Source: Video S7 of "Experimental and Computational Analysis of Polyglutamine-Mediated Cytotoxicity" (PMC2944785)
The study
The authors combine live-cell imaging with stochastic computer modelling to study how an expanded polyglutamine protein, proteasome function, the stress kinase p38MAPK, reactive oxygen species, inclusion bodies (large protein aggregates) and cell death relate to one another.

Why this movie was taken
It is the p38MAPK-inhibitor condition in a set that also has untreated, proteasome-inhibitor and BSO (glutathione-depleting) conditions. Human U87MG glioblastoma cells were pre-treated with SKF86002 (20 µM) for 2 h, then transiently transfected with one construct encoding two proteins: HttQ103-YFP (yellow; huntingtin fragment with 103 glutamines) and mRFPu (red; a reporter normally degraded quickly by the proteasome, so its level reports proteasome function). Single panel: phase-contrast brightfield (grey) merged with YFP and RFP. 10× objective, one image every 10 min, for about 24 h starting 24 h after transfection. No clock or scale bar is visible in the two frames checked.

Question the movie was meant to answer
With p38MAPK inhibited, how do the distribution of the yellow protein, the level of the red reporter and the state of the cells behave over time?

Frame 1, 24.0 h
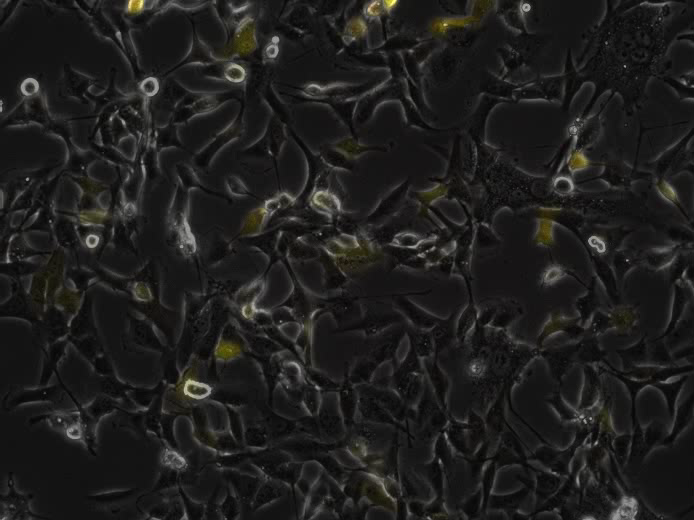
These U87MG glioblastoma cells are being asked to cope with a protein that they clear poorly. Transfected cells make HttQ103-YFP, whose long glutamine tract can drive it from a soluble, diffuse pool into a compact inclusion, and mRFPu, which working proteasomes normally destroy almost as fast as it is made, so its accumulation reports failing degradation. In the study's framework, polyglutamine load, proteasome impairment and reactive oxygen species can reinforce one another, with p38MAPK relaying stress toward death. SKF86002 blocks that kinase, so the movie tests whether cells survive longer, and whether aggregation or proteasome failure proceeds anyway.

At 24 h, a minority of cells express HttQ103-YFP, at widely varying levels that probably reflect uneven plasmid uptake. In most of them it fills the spread cell body evenly, so the protein still looks largely soluble; small inclusions could escape detection at 10×. mRFPu is low in most expressing cells, consistent with working proteasomes, though a few stronger expressers carry a mixed signal suggesting some reporter build-up. Most cells are attached, with long processes. Scattered rounded, phase-bright cells, some HttQ103-YFP-positive and others not, could be dividing or dying; one frame cannot distinguish these.

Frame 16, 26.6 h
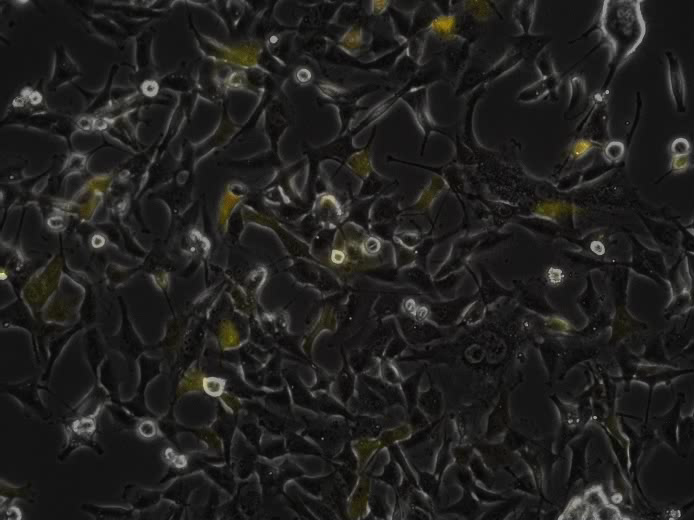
The culture is both dividing and losing cells, while polyglutamine stays largely soluble. One rounded HttQ103-YFP-positive cell in the upper left begins to split at about 24.9 h and then loses most of its rounded form, so this load has not blocked division there. A neighbouring cell without visible reporter rounds up by 25.4 h and is a pair by 26.1 h, and two more on the right round up at 26.1 h. This settles part of the earlier ambiguity: some round cells were mitotic. Others, including one beside an expressing cell in the lower left, stay round throughout, longer than these divisions take, suggesting arrest or dying. A non-expressing cell that rounded early becomes ragged and blebbed by 26.6 h, probably apoptotic, so p38MAPK inhibition does not prevent all death. A huge flat, multinucleate cell contracts abruptly after 26.1 h; its fate is open.

HttQ103-YFP shows no clear inclusions. A few expressers look more orange, hinting at mRFPu build-up, although cell contraction could concentrate both proteins.

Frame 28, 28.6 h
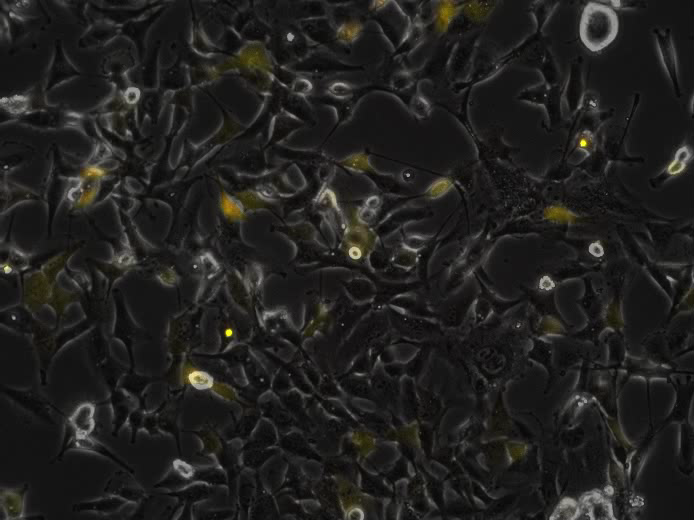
HttQ103-YFP has now crossed from soluble to aggregated in two cells, and the switch is fast. In the left-centre expresser, a tiny focus stands out of the diffuse pool at about 26.7 h. It brightens by 26.9 h, and by 27.6 h the surrounding signal is nearly gone. An upper-right cell contracts first, forms a focus by 27.9 h and is largely cleared of diffuse protein by 28.6 h. This pattern fits a rate-limiting nucleation step, after which the seed drains the soluble pool. p38MAPK inhibition therefore does not prevent inclusion formation. A compact bright body at the left edge, already present at 26.6 h, is strongly refractile and carries only a weak, hollow HttQ103-YFP signal, so it is more likely a shrunken cell or remnant than an inclusion.

Two left-side expressers become more orange without visible inclusions, so mRFPu build-up, and probably proteasome impairment, need not await a visible inclusion, although both cells also contract. The huge contracting cell is now fully rounded, its fate still unclear; one long-rounded, non-expressing cell flattens partly, so rounding is not always terminal.

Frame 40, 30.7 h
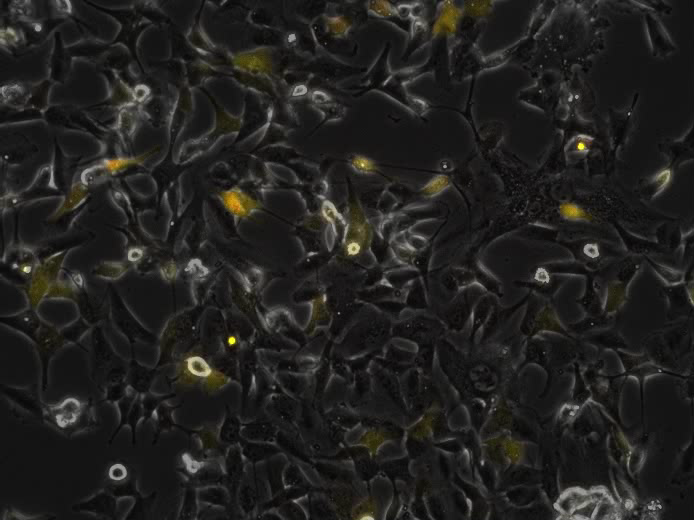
The giant cell has survived its rounding, which looks more like an abnormal mitosis than death. It constricts into blebbing lobes at about 29.1–29.7 h; one lobe then passes beyond the edge of the field while the other rounds smoothly and spreads as a broad, granular cell by 30.7 h. That sequence suggests attempted division of a polyploid cell, but with one lobe out of view and no chromosome label, whether cytokinesis succeeded cannot be judged. A non-expressing neighbour on the left rounds at 29.3 h, appears paired by 30.0 h and flattens soon after, so ordinary division continues.

Both established HttQ103-YFP inclusions stay compact. The left-centre one persists in a still-attached cell, so aggregation is not immediately lethal, while the upper-right host rounds more tightly around its inclusion. A slender central expresser contracts and shows a bright point by 30.7 h, but that point is refractile and its HttQ103-YFP stays evenly spread, so it is not an inclusion.

The strong mRFPu-rich cell left of centre keeps a high mixed signal without a clear inclusion, consistent with persistent proteasome impairment. A lower expresser in the left pair fades as it elongates, so its earlier brightness may have partly reflected contraction.

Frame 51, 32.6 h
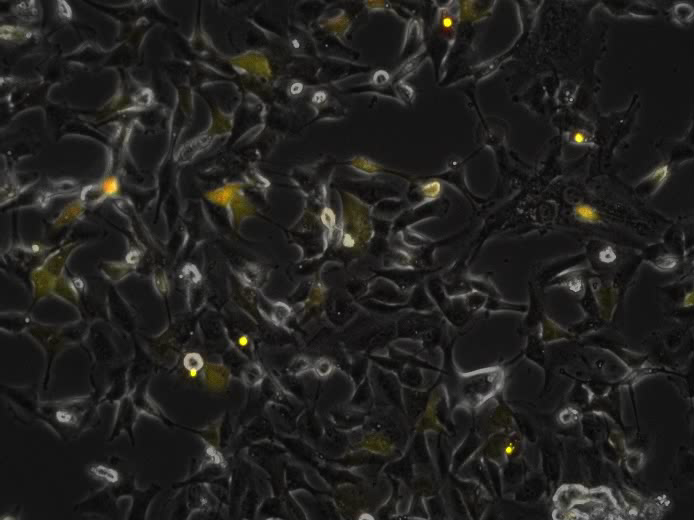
Aggregation is spreading: three more expressers switch HttQ103-YFP from soluble to inclusion, each on its own schedule. The lower-right cell forms a focus by about 31.0–31.2 h, gains two smaller satellite foci by 31.7 h and has lost most of its own diffuse protein by 32.6 h, which suggests several nucleation sites, or fragments, sharing one pool. The top cell and the expresser beneath the long-rounded cell in the lower left nucleate only around 32.1 h, yet lose most of their diffuse protein by 32.6 h. The latter's neighbour stays diffuse, as expected if each cell nucleates independently by chance.

The top cell was already mRFPu-rich, and a faint mRFPu haze remains around its inclusion. The reporter build-up thus preceded aggregation and was not swept up completely, although losing diffuse HttQ103-YFP also unmasks it. The left mRFPu-rich cell instead contracts into a compact body without a clear inclusion, probably stressed. The slender central expresser re-elongates with its protein still diffuse.

A non-expressing cell at lower left becomes paired by 31.7 h, so division continues.

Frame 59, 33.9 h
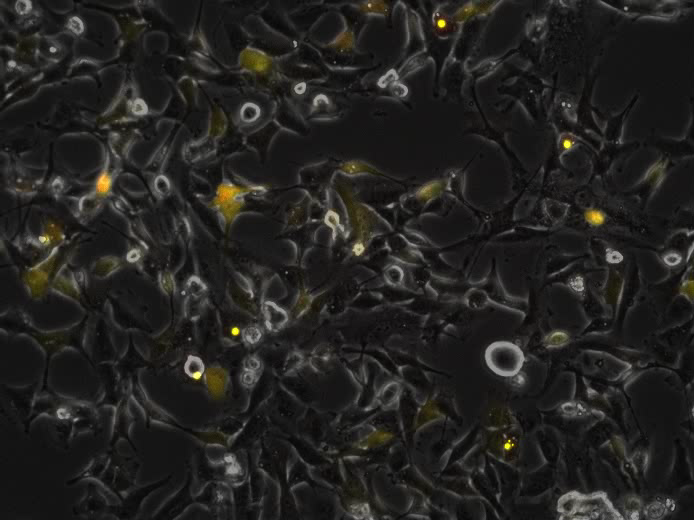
The culture spends this interval mostly consolidating existing inclusions rather than clearly starting new ones, while the cell cycle continues in cells without visible reporter. In the lower-right host, the satellite HttQ103-YFP foci stay grouped around the main one; the dim diffuse signal beside it lies mostly in an adjoining low expresser. The other established inclusions stay compact. A faint mRFPu haze persists around the top cell's inclusion and is now easier to see around the upper-right one, so sequestering polyglutamine has not visibly restored reporter clearance. The slender central expresser shows a refractile point from about 33.3 h, but HttQ103-YFP is not concentrated there, so it has not nucleated. The expresser beside the long-rounded cell also stays soluble.

A second very large, non-expressing cell pulls in its edges by 32.7 h and is round by 33.1 h, perhaps entering mitosis as a polyploid cell; stress is also possible. Two ordinary cells divide: a round one above the centre becomes paired by 33.1 h, and another below the left-centre inclusion is paired by 33.8 h. Both sets of daughters are still rounded at 33.9 h.

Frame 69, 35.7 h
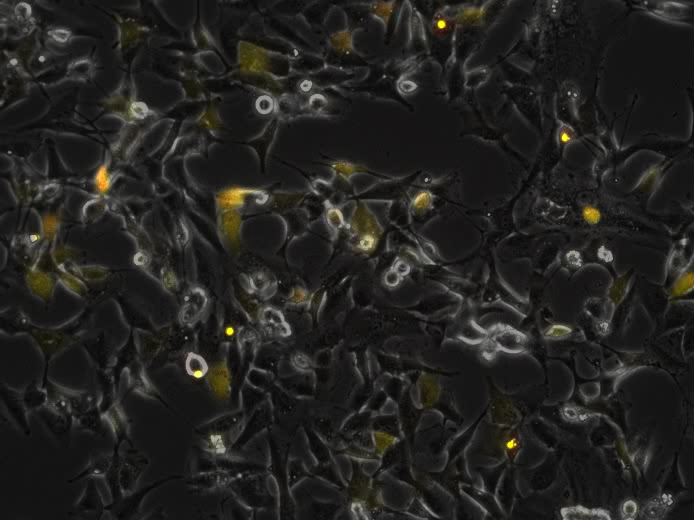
The second giant cell was most likely in mitosis, which now makes stress a weaker explanation. It stays round until 34.5 h, then abruptly becomes lobed and blebbed by 34.6–34.8 h and resolves into two large lobes by 35.1 h; one lobe has begun to re-spread by 35.7 h while the other is still bright. Blebbing at mitotic exit is known from other cells, where cortical contraction briefly detaches membrane; whether this cell completes cytokinesis is unclear. An ordinary non-expressing cell on the right also rounds, cleaves by 35.3 h and flattens. Nearby, a small non-expressing cell collapses and turns ragged, probably apoptotic.

HttQ103-YFP shows no clear new inclusion. In the lower-right host, the separate foci draw into a tighter cluster, with an mRFPu haze now visible around it, so inclusion growth again has not restored reporter clearance. The slender central expresser stays diffuse. The expresser to its right contracts and looks more orange, suggesting stress or mRFPu build-up, although contraction concentrates both proteins.

An expresser lying over the upper-right granular giant has drawn in its tail and becomes a compact, nearly round body without the bright phase rim of a loosely attached cell; it may be sinking into or beneath the giant.

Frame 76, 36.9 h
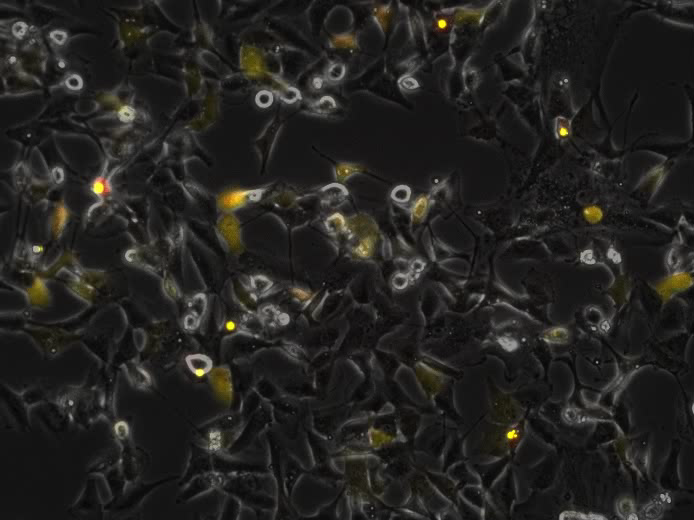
The left mRFPu-rich cell finally nucleates, several hours after it contracted into a compact, stressed-looking body. Its mixed signal is still continuous at 36.0 h, a HttQ103-YFP focus stands out by 36.5 h, and by 36.7–36.9 h the inclusion is compact, with strong mRFPu beside it. The two proteins have separated: polyglutamine condenses while much of the reporter stays outside. This is the clearest case here of mRFPu build-up preceding aggregation. Its higher apparent mRFPu afterwards may be partly unmasking, but the inclusion has certainly not restored reporter clearance within this half hour.

Older inclusions persist compactly. In a low-level expresser on the right, a faint HttQ103-YFP point is just discernible within the diffuse pool from about 36.0 h; most other expressers stay diffuse.

The second giant cell keeps re-spreading after its probable mitosis: one lobe is flat, and the other loses its bright outline by 36.9 h, leaving a small refractile core over a granular sheet. Another non-expressing cell rounds at 36.7 h beside a central expresser, perhaps entering mitosis; one of a nearby round pair blebs, which could mean death or a late step in division.

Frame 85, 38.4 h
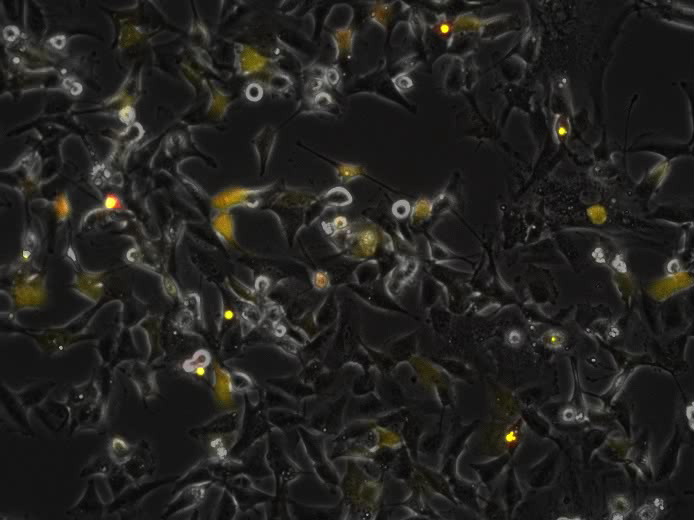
A low-level expresser on the right, next to the refractile core left by the second giant cell, converts its HttQ103-YFP to an inclusion slowly. The faint point of 36.9 h brightens through 37.4–37.9 h while the diffuse pool fades, and by 38.4 h a small focus sits in a rounder, dimmer cell, more than two hours after it could first be made out. Strong expressers took well under an hour. The slower growth and small final size are expected when little soluble protein is available, so a high load is probably not essential for nucleation.

The left mRFPu-rich cell still holds strong reporter beside its inclusion about 1.5 h after aggregating, so proteasome function shows no visible recovery. Another mRFPu-rich expresser, below centre, retracts and rounds from about 37.7 h without a clear inclusion, suggesting stress or early death.

The long-rounded lower-left body becomes two-lobed by 37.4 h and carries a faint mRFPu haze. It may therefore be part of the adjoining inclusion host rather than a non-expressing neighbour; blebbing and late division both remain possible. A non-expressing cell near the left inclusion blebs abruptly by 38.4 h, either dying or leaving mitosis.

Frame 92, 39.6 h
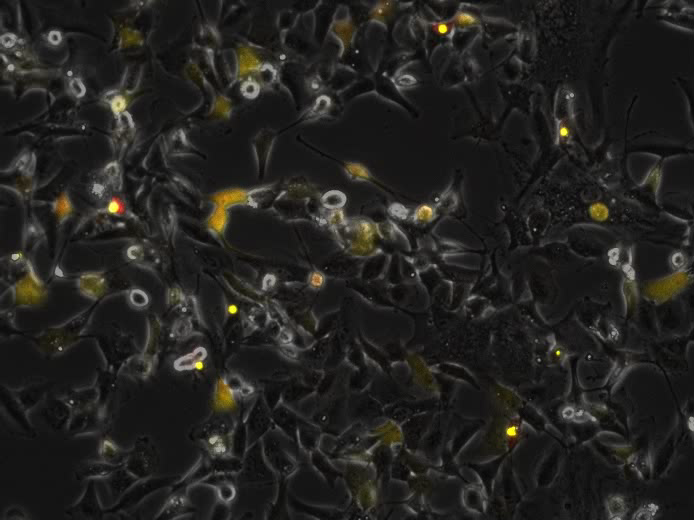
Abnormal-looking cells are more prominent than new aggregation in this interval, and most lack visible reporter. The blebbed cell by the left inclusion stays ragged and shrinks, so apoptosis now fits better than mitotic exit. The cell that rounded beside a central expresser at 36.7 h elongates at 38.7 h, becomes two blebbing lobes by 38.9 h and then a single ragged mass by 39.6 h. After about two hours rounded, that could be a failed or blebbing division as readily as death. The neighbouring expresser then rounds up, concentrating HttQ103-YFP without a clear inclusion.

The slender central expresser loses its refractile point by 39.1 h and its HttQ103-YFP remains diffuse. The right-hand low-level focus persists, but its host loses its rounded outline between 38.9 and 39.6 h, most likely by flattening, so the focus does not appear to have killed its cell yet. The second giant cell's remaining core flattens at the same time.

mRFPu remains strong beside the left inclusion, roughly 3 h after aggregation, still without visible recovery of clearance. The left-centre pair stays soluble despite its mixed signal. Elsewhere, a non-expressing cell newly rounds at lower left, possibly entering mitosis.

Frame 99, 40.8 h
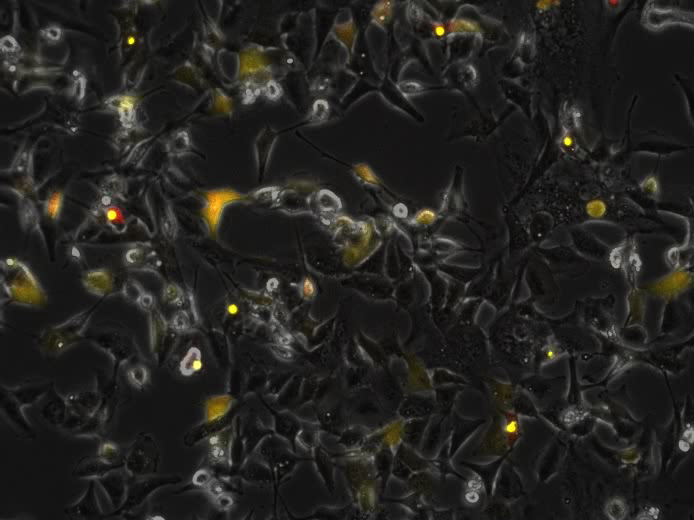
HttQ103-YFP aggregation resumes in a modest expresser at the upper left, whose protein is diffuse at 39.6 h, forms a focus by 39.9 h and is largely condensed by 40.5 h. The cell shows no obvious mRFPu beforehand, so visible proteasome impairment is probably not a prerequisite for nucleation. By contrast, the left mRFPu-rich host still holds strong reporter about 4 h after aggregating. The far-left mRFPu-rich expresser and the left-centre pair contract and brighten without inclusions, so concentration may explain part of their gain.

Non-expressing cells keep cycling: the lower-left cell that rounded at 39.6 h is paired by 40.5–40.6 h, supporting mitosis, and two others become pairs, one beside the lower-left expressers and one at lower centre-right by 40.8 h. The central cell that was a ragged mass at 39.6 h regains a smooth outline by 39.9 h, so its blebbing was not terminal and fits a troubled mitotic exit. Of two round cells near an expresser above the left-centre pair, one that has been round for about six hours breaks into blebbing lobes at 40.3–40.6 h, either dying or leaving a prolonged mitosis. A rounded HttQ103-YFP-positive cell at the upper left turns lobed at 40.1 h, then irregular; blebbing death and late division both remain possible.

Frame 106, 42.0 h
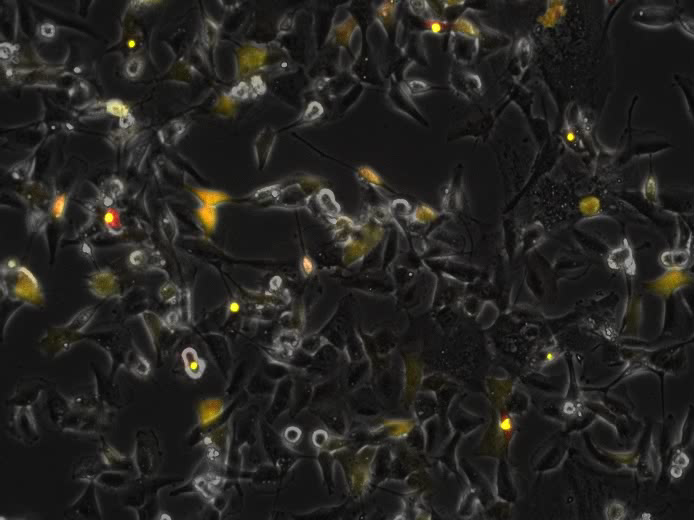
No cell clearly forms a new HttQ103-YFP inclusion; the informative changes are in cell shape and survival. The central expresser that had rounded by 39.6 h loses its phase-bright outline and begins to flatten again by 42.0 h with its protein still diffuse, so its rounding was reversible rather than terminal. The left-centre mRFPu-rich pair draws apart into two clearer cell bodies yet stays soluble, again showing that a high mixed signal can persist for hours without nucleation.

In the lower left, the inclusion now lies inside a lobe of the two-lobed body, with an mRFPu haze in the other. This strengthens the view that the long-rounded "neighbour" is the inclusion host, though overlap remains possible. The left host keeps strong mRFPu about 5 h after aggregating, and in the lower-right host the reporter around the inclusion has grown clearly since 33–34 h, long after its soluble polyglutamine was drained. That later rise cannot be unmasking; it suggests that degradation keeps failing after aggregation.

Among cells without visible reporter, one at the right edge becomes paired by 42.0 h, consistent with division. Another nearby pair becomes ragged, probably dying. Two neighbouring cells at lower centre pull in and round up in place between about 41.0 and 42.0 h, probably entering mitosis.

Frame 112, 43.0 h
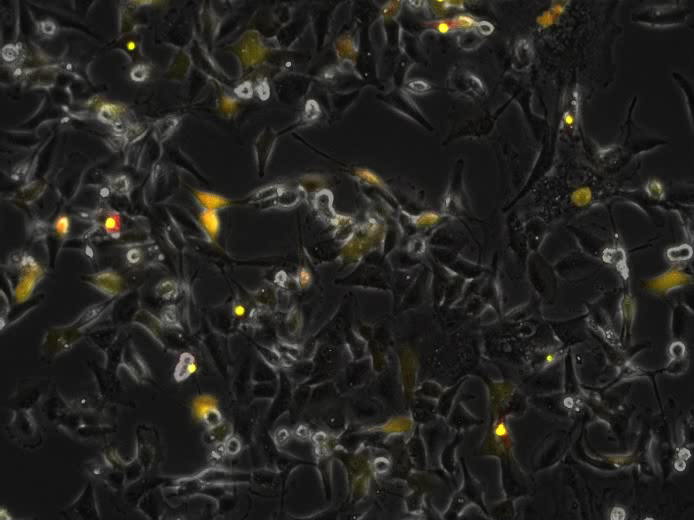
Cells without visible reporter complete divisions while HttQ103-YFP starts no clear new inclusion inside the field. The two rounded cells at lower centre are each paired, the left by 42.9 h and the right by 43.0 h, so their rounding was mitotic. At the top edge, beside the existing top host, another cell carrying a HttQ103-YFP inclusion comes into view by 43.0 h, so its onset was missed.

The far-left mRFPu-rich expresser shortens abruptly between 42.9 and 43.0 h and looks brighter, but its mixed signal stays even without a separate focus, so contraction rather than aggregation explains the change. The left host still holds strong mRFPu about 6 h after aggregating. The upper-right host shifts position and carries its inclusion along, so it still seems able to move.

The upper-left HttQ103-YFP-positive cell that had looked irregular loses its bright rounded form by 42.3 h, leaving dimmer, diffuse protein; this favours re-spreading over death. The ragged central cell of 39.6 h also flattens by 43.0 h, confirming that it survived. In the lower left, the inclusion now lies at the margin of the two-lobed body rather than clearly inside a lobe, so its ownership is uncertain again.

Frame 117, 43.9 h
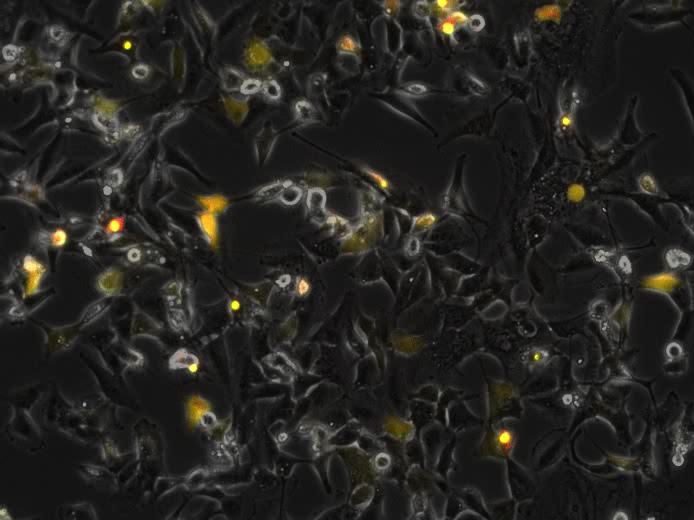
HttQ103-YFP now nucleates in the slender expresser above the centre, which has kept a diffuse and increasingly mRFPu-rich signal for many hours. Its signal is continuous along the cell at 43.0 h, a focus appears near one end by 43.4 h, and by 43.9 h it is compact with mRFPu-rich signal trailing behind it. As in the left host, reporter build-up precedes condensation and the reporter is not fully drawn in. That left host still holds strong mRFPu about 7 h after aggregating, and the lower-right host's mRFPu has risen again around its inclusion.

The far-left cell rounds further but keeps an even, mixed signal without a focus. The left-centre pair remains soluble.

The low-level host on the right rounds around its focus from about 43.4 h. Stress seems likely, though its earlier re-spreading means it need not be dying.

Among cells without visible reporter, the lower-centre pairs lose their bright outlines, consistent with daughters flattening after mitosis, while an elongated central cell newly rounds.

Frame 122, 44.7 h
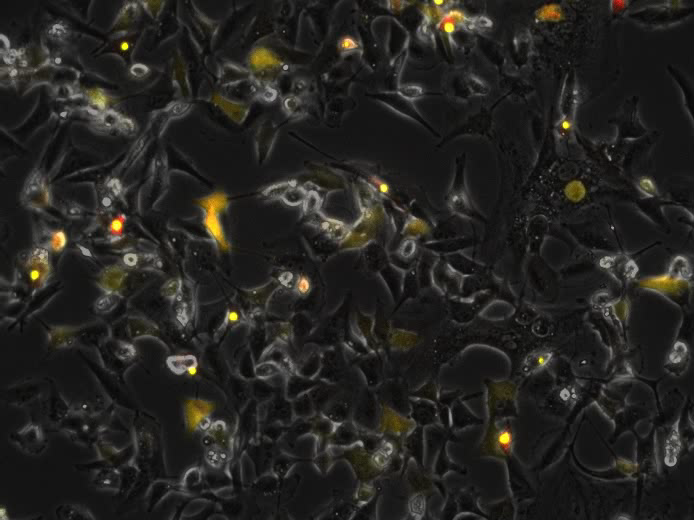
Two more mRFPu-rich expressers switch HttQ103-YFP from soluble to inclusion. In the lower of the two far-left mixed-signal cells, the protein still fills the cell at 44.1 h, a focus is compact by 44.2–44.4 h, and the surrounding diffuse signal has fallen but not vanished by 44.7 h, leaving a dim mixed haze. In a small cell near the top, a focus appears at 44.6 h and dominates by 44.7 h, with mRFPu beside it. Reporter again appears before aggregation and is not fully drawn in. The rounded far-left neighbour stays mixed without an inclusion, so similar cells still nucleate at different times.

The slender cell above centre keeps its compact inclusion, which firms up that nucleation. The left host retains strong mRFPu about 8 h after aggregating.

The low-level right-hand host elongates again, so its rounding was reversible and not terminal. At the right edge, a round cell without visible reporter looks two-lobed by 44.7 h, consistent with division.

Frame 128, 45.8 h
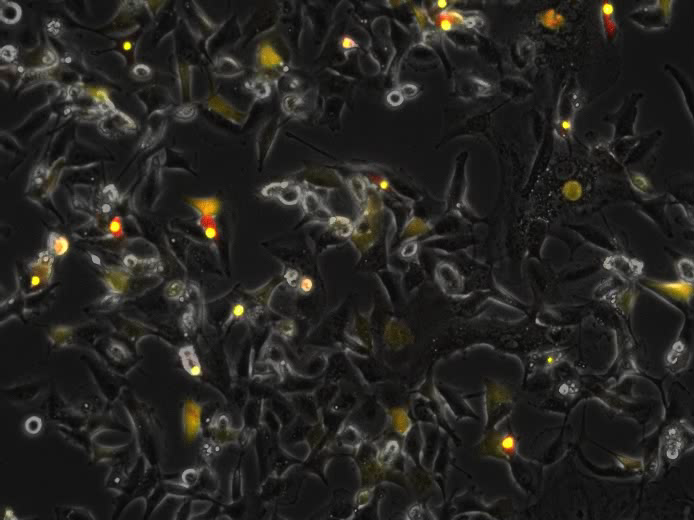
The lower cell of the left-centre pair finally nucleates after many hours of soluble, mixed signal. HttQ103-YFP still fills it at 44.9 h, forms a focus by 45.1 h and a compact inclusion by 45.3 h, and is nearly all drained by 45.4–45.6 h, leaving strong mRFPu alongside. That reporter was probably already present and is unmasked as polyglutamine condenses, since new synthesis would hardly build up so quickly. Its adjoining partner stays diffuse and mixed, so even touching cells with similar loads nucleate independently.

Another mRFPu-rich cell moves in at the upper-right edge already carrying an inclusion, so its onset was missed. The left host retains strong mRFPu about 9 h after aggregating. The rounded far-left cell still lacks a clear inclusion.

The smooth HttQ103-YFP-positive body within the upper-right granular giant abruptly tightens at 45.1 h, losing about a quarter of its area as its signal concentrates, then swells back by 45.8 h. This reversible shape change suggests a separate, still mobile body, with its polyglutamine soluble.

The low-level right-hand host flattens again around its persistent focus, so it is still alive. Among cells without visible reporter, a spindle cell near top centre rounds up between 45.4 and 45.6 h beside an already round neighbour, probably entering mitosis, and one at lower left rounds by 45.4 h.

